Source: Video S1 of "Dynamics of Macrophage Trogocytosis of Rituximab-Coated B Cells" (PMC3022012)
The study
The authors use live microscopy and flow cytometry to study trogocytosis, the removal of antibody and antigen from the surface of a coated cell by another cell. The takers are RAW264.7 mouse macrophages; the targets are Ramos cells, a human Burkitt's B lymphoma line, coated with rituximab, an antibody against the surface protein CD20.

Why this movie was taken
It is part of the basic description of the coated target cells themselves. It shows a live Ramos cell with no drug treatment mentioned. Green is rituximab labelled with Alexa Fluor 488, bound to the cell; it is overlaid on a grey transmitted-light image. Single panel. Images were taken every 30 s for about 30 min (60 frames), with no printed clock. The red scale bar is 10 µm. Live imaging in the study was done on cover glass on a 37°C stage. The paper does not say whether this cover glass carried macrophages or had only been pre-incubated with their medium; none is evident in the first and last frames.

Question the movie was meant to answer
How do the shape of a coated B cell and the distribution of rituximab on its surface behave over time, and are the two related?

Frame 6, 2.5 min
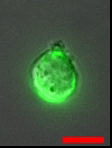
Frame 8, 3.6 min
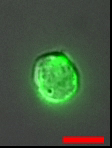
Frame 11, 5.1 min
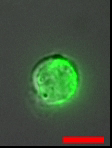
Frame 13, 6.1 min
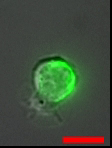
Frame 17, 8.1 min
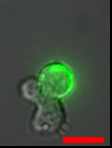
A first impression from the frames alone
The closing neck gathers rituximab, and antibody then builds up on that general side as the rear while the next front forms near the opposite pole. Seen: a compact antibody patch appears at the neck by about 2.0-2.5 min and outlasts the neck. It joins a crescent that becomes the rear of the next, reversed front. Antibody also builds up near the former neck at 20.3-21.9 min. The second gathering is temporary, and the final rear lies on the neighbouring flank. Established knowledge: contractile cortex can draw in crosslinked surface proteins. Inference: contractile material left by a collapsed front may bias where the next rear forms, as a short-lived polarity memory. There are only two episodes, and the second reversal is incomplete. Focus and saturation could inflate the second gain.

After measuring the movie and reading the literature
Antibody gathers where one cell's front collapsed
In one front collapse of one antibody-coated B cell, a bright antibody patch formed where the front had just been pulled back and became part of the new rear, but the full sequence was clear in only 1 of 8 collapses examined.

The tests this idea most needs could not be run: a neutral membrane dye, myosin or actin markers, and local inhibition at the neck. The one test available, repetition in other collapses, came out mostly against it. The full sequence is clear in 1 of 8 collapses.

A Ramos B cell coated with fluorescent rituximab alternates between a round form and a form with an antibody-poor front and an antibody-rich rear. The reader proposed that the neck of a collapsing front collects antibody and marks where the next rear will form.

The first half is real in the first collapse. Between frames 5 and 7 the green peak at the neck goes from 133 to 230 while the cell median moves only from 91 to 121. The old bottom crescent is still bright then, so this is not the old cap sliding round. The patch outlives the neck and joins the upper-right crescent, while the next front emerges from the old rear. Clipping is not the cause: the paper's own grey fluorescence panel at 5 min shows the patch as the brightest rim region. The text says antibody becomes homogeneous on round cells; this panel is an exception that the passages I read do not discuss.

The second episode is weaker. Green near the former neck doubles (87 to 180, frames 38-46), but that side is bright in transmitted light and clipped, while the right rim stays higher through frame 45. Refilling of a depleted surface would give much of this. The 20-min panel shows that side dim, though it precedes the claimed build-up. The final rear lies, by eye, 60-70 degrees away.

In S2, a mobile cell takes in its front without a compact bright patch and its rear re-forms far from the neck. My rim numbers for that cell came from a failed mask and are withdrawn. S5 cell B twice keeps its rear, as does the right-hand cell. S5 cell A reverses once, but its patch travels along the flank; its second collapse is partly consistent. Scoring was by eye and unblinded.

I favour local compaction of antibody-bearing membrane at the neck in episode 1, occasionally absorbed into the next rear. Contraction as its cause is inferred; folding remains open. Nearest opened work shows uropod proteins clustering before the uropod, myosin-based polarity memory and rear myosin limiting reversals. What is left as new is a modest detail, visible in a published figure, from one collapse.

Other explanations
1. Membrane folding or stacking as the front is taken back in. For: crumpled remnants lie over the patch in frames 5-8. Against: the patch lasts past frame 16, and the front is antibody-poor. About 30%; untestable without a neutral dye.
2. New uropod assembly that happens to start near the old neck. For: uropod proteins cluster on the membrane before the uropod protrudes (PMC2808253), and other cells re-form the rear away from the neck. About 35%; compatible with gathering.
3. Cell rolling or rotation of the antibody cap. For: in S5 cell A the bright peak moves from -68 to +38 deg between frames 13 and 16. Against in S1: old crescent and new patch coexist in frames 6-8. About 10% for episode 1, possible for episode 2.
4. Clipping, transmitted-light shading, focus and display scaling. Clipping does not explain episode 1 (Fig. 1 grey panel); serious for episode 2. Focus was not independently tested.
5. Ordinary return to uniform antibody on rounding, the paper's account. Enough for much of episode 2, not for the compact patch in episode 1.

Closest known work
Nearest opened: PMC2808253 (passages), T cells. Same: uropod proteins cluster on the membrane before the uropod protrudes, and myosin II is needed. Differs: no link to a collapsed front's neck. Its references list Bornens 1989 and Paluch 2005 on cortical shape oscillations (titles only, not opened).
PMC3022012 (source, opened): same cell and same enrichment; the neck patch is visible in Fig. 1 but not described in the passages read.
PMC7877599 (passages): Dictyostelium; myosin accumulates about 2 s before a pseudopod retracts, and rear myosin stores polarity for about 2 min. Differs: memory favours persistence, and no surface antibody is followed.
PMC8595366 (passages): neutrophil-like cells; rear myosin II limits light-driven reversals and redistributes slowly. Differs: imposed reversal, no neck. It cites Prentice-Mott 2016 on directional memory (not opened).
PMC8253594 (abstract opening only): cofilin-1 enriched at leader bleb necks in melanoma cells.
Left as new: antibody-bound CD20 compacted at a collapsing front's neck and joining the next rear, in one episode.

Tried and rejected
S2 mobile cell rim measurement: WITHDRAWN. Tracking in a check jumped to a neighbour, and in a check the seeded mask filled nearly the whole 30-pixel search disc (about 2,820 of 2,827 pixels in most frames), so its 'rim' was the disc edge, not the cell edge. Its numbers (including neck-side values up to 1.41 of the mean at frame 44, which would favour some gathering) are not used; S2 is judged by image only.
Halo outside the cell as an unsaturated proxy: too flat (0.93-1.12 of mean) and contaminated by the front.
Vector mean of rim angle: biased toward the dark-shaded upper right because the merge clips on the bright side; not trusted for episode 2. S5 cell A's mask merged with a neighbour at frame 58.
Pure cap rotation was rejected for episode 1; polarity memory as a general rule was rejected on the S2 and S5 cases.

